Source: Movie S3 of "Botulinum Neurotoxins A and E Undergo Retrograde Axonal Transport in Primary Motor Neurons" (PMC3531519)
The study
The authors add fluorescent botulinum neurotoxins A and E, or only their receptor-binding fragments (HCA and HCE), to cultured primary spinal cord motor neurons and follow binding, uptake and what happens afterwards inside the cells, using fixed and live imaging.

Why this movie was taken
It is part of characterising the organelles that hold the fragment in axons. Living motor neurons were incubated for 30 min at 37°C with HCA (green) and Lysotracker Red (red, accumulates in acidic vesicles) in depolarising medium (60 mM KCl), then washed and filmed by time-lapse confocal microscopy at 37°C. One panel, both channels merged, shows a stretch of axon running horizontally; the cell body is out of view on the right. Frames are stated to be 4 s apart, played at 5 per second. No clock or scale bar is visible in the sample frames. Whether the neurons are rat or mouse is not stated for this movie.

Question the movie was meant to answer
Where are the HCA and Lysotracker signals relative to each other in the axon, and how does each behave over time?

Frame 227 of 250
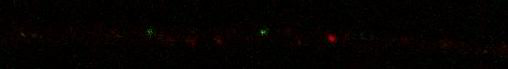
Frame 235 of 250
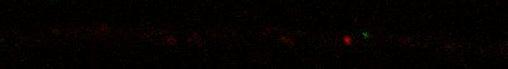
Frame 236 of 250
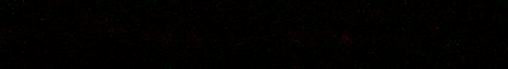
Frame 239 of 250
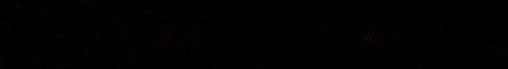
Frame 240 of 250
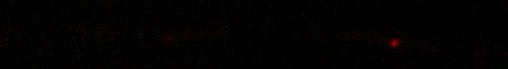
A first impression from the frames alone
Acidic organelle encounter: two bodies go in, three may come out, with unequal Lysotracker signal. Seen: at frame 214 two acidic organelles of roughly similar, modest brightness approach each other, and at frame 221 they touch obliquely. By frames 227-228 a clearly brighter body runs somaward, a dim one runs distally, and a third weak spot stays near the meeting site. That spot is still there at frames 235, 242 and 250. My notes read this mainly as passing. Inference: brief fusion followed by fission, with unequal partition of acidic lumen or membrane, would also explain the extra body and the brightness asymmetry. Known from other work: endolysosomes can exchange content by kiss-and-run. Alternatives are a dim organelle already at the site, or one body moving into focus. Focus or detection was already unstable at this stage.

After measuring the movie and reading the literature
Acidic organelle comes apart as another passes
In one event in one living motor-neuron axon, an acidic spot that had moved outward and paused seems to come apart, one piece going on outward and one staying, while a brighter organelle passes the other way; whether this was true division, and whether the passage caused it, is untested.

This rests on one event. Two acidic organelles meet in mid-axon near x=290. A travels toward the soma; B came from a long-parked cluster at x~400, ran distally and paused. At frame 223 three Lysotracker spots are visible together: a new dim one (D) that runs distally, A, and a weak one (T) that settles near 290 and remains at the end. The first reader's count, two in and three out, is confirmed.

Limits come first. With one dye, one plane and 4 s frames, division of one organelle cannot be told from separation of two that travelled together. The site is empty through frame 213, where injected spots of the same brightness are almost always found on open axon. Once B is there, however, a T-like companion 5-9 px away is nearly always missed. T's absence is therefore shown before B's arrival, not during its pause.

The signal budget favours B as the source. D and T together amount to about 85% of B in fits and 97% in fixed apertures. A does not dim; it is on average brighter afterwards, which goes against a simple "untouched" account, but it had dipped at frames 213-216 and recovered by 217-219, before touching B. The brightness asymmetry read as unequal partition thus existed before contact. A and B also stay two spots in frames 220-222. Fusion between A and B is not supported, though a small transfer cannot be excluded. Static spots give no sign of improved focus at frame 223; one of four dims slightly.

Did the passage cause it? Untested. B seems to have left a dim spot at x~404 on departure with no partner nearby. Of five departures in the quieter half, two sites stayed above their neighbouring control, one of them already occupied. In S4, the only other Lysotracker movie, clusters separate but I found no clean one-to-two event.

I give about 65% to B coming apart, mostly as a loose pair. Figure 6 and the passages read use Lysotracker only to show that toxin carriers are non-acidic. Lysosome fission and fusion are described in neuronal somata (PMC8302662), so even the stronger reading is a new instance of known behaviour. Differently labelled lysosomes at faster frame rates would decide it.

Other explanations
1. T was a separate organelle that arrived near B or came into focus after f213, ~15%. For: blind zone beside B; single plane; field collapse at f236-241. Against: needs an unrelated loss from B equal to D+T. Focus: four static spots give no evidence for improved focus at f223; x~404 falls from 800 to 597 (p=0.038), x~225 from 536 to 353 (p=0.051), two others unchanged. A small focus change in the other direction is possible.
2. Fusion of A with B, then unequal fission, ~8%. For: contact f220-225; A on average brighter afterwards, so a small transfer cannot be excluded. Against: two spots persist in f220-222, B's fitted signal is unchanged then (2,739-3,158), A had brightened by f217-219, before contact, and fluctuated widely on its own.
3. D was shed by A, ~7%. For: A's fit is noisy (7,243 / 3,861 / 5,804 / 5,145 in f220-223) and D appears on A's side. Against: A not dimmer afterwards; B's loss unexplained.
4. T already stationary at the site long before, ~3%. Against: empty in f140-213.
5. Compression artefact, ~2%: block edges distort shapes in f220-223, but D lasts at least 5 frames and T more than 15.
T's brightening after f241 is field-wide (x~172 rises 737 to 4,914) and uninformative.

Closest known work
PMC8302662 (opened), the nearest: LAMP1-GFP/SirLyso lysosomes in neuronal somata filmed at 1 frame/s, with fusion and fission events about equally frequent, including budding of one lysosome from another. Same: a neuronal acidic organelle giving two bodies. Differs: soma/pre-axonal region, membrane marker. What is left as new is only the place (mid-axon) and the coincidence with an oppositely moving organelle, n=1, with division itself unproven.
PMC6823667 (opened): review of cargo crowding; stationary cargo impede moving cargo. No splitting in passages read.
PMC8186482 (not opened, abstract): kiss-and-run and full fusion of late endocytic organelles in HeLa.
PMC4021352, PMC9845747 (not opened, abstracts): opposing motors support endosomal vesicle fission; possible mechanism only.

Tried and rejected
Pre-existing spot at x~291 in f140-213: none. Hidden doublet in B f214-219: two-Gaussian fits inconsistent, neither shown nor excluded. My earlier statement that T and D were absent as separate spots in f218-222 is narrowed: a check shows the detector is nearly blind 5-9 px from B. My earlier statement that A was unchanged by the passage is narrowed: it did not dim, but its average rose. A faint body drifting somaward from x~308-314 at f216-217 was rejected as the source of T (wrong direction). A+T fits at f224-225 are poorly separated and were not used. Base rate of remnants after departures: only the quieter part of the movie was usable. First S4 load used the wrong folder and was repeated. S1, S2 (no Lysotracker) and S5-S7 (rat behaviour) not opened.

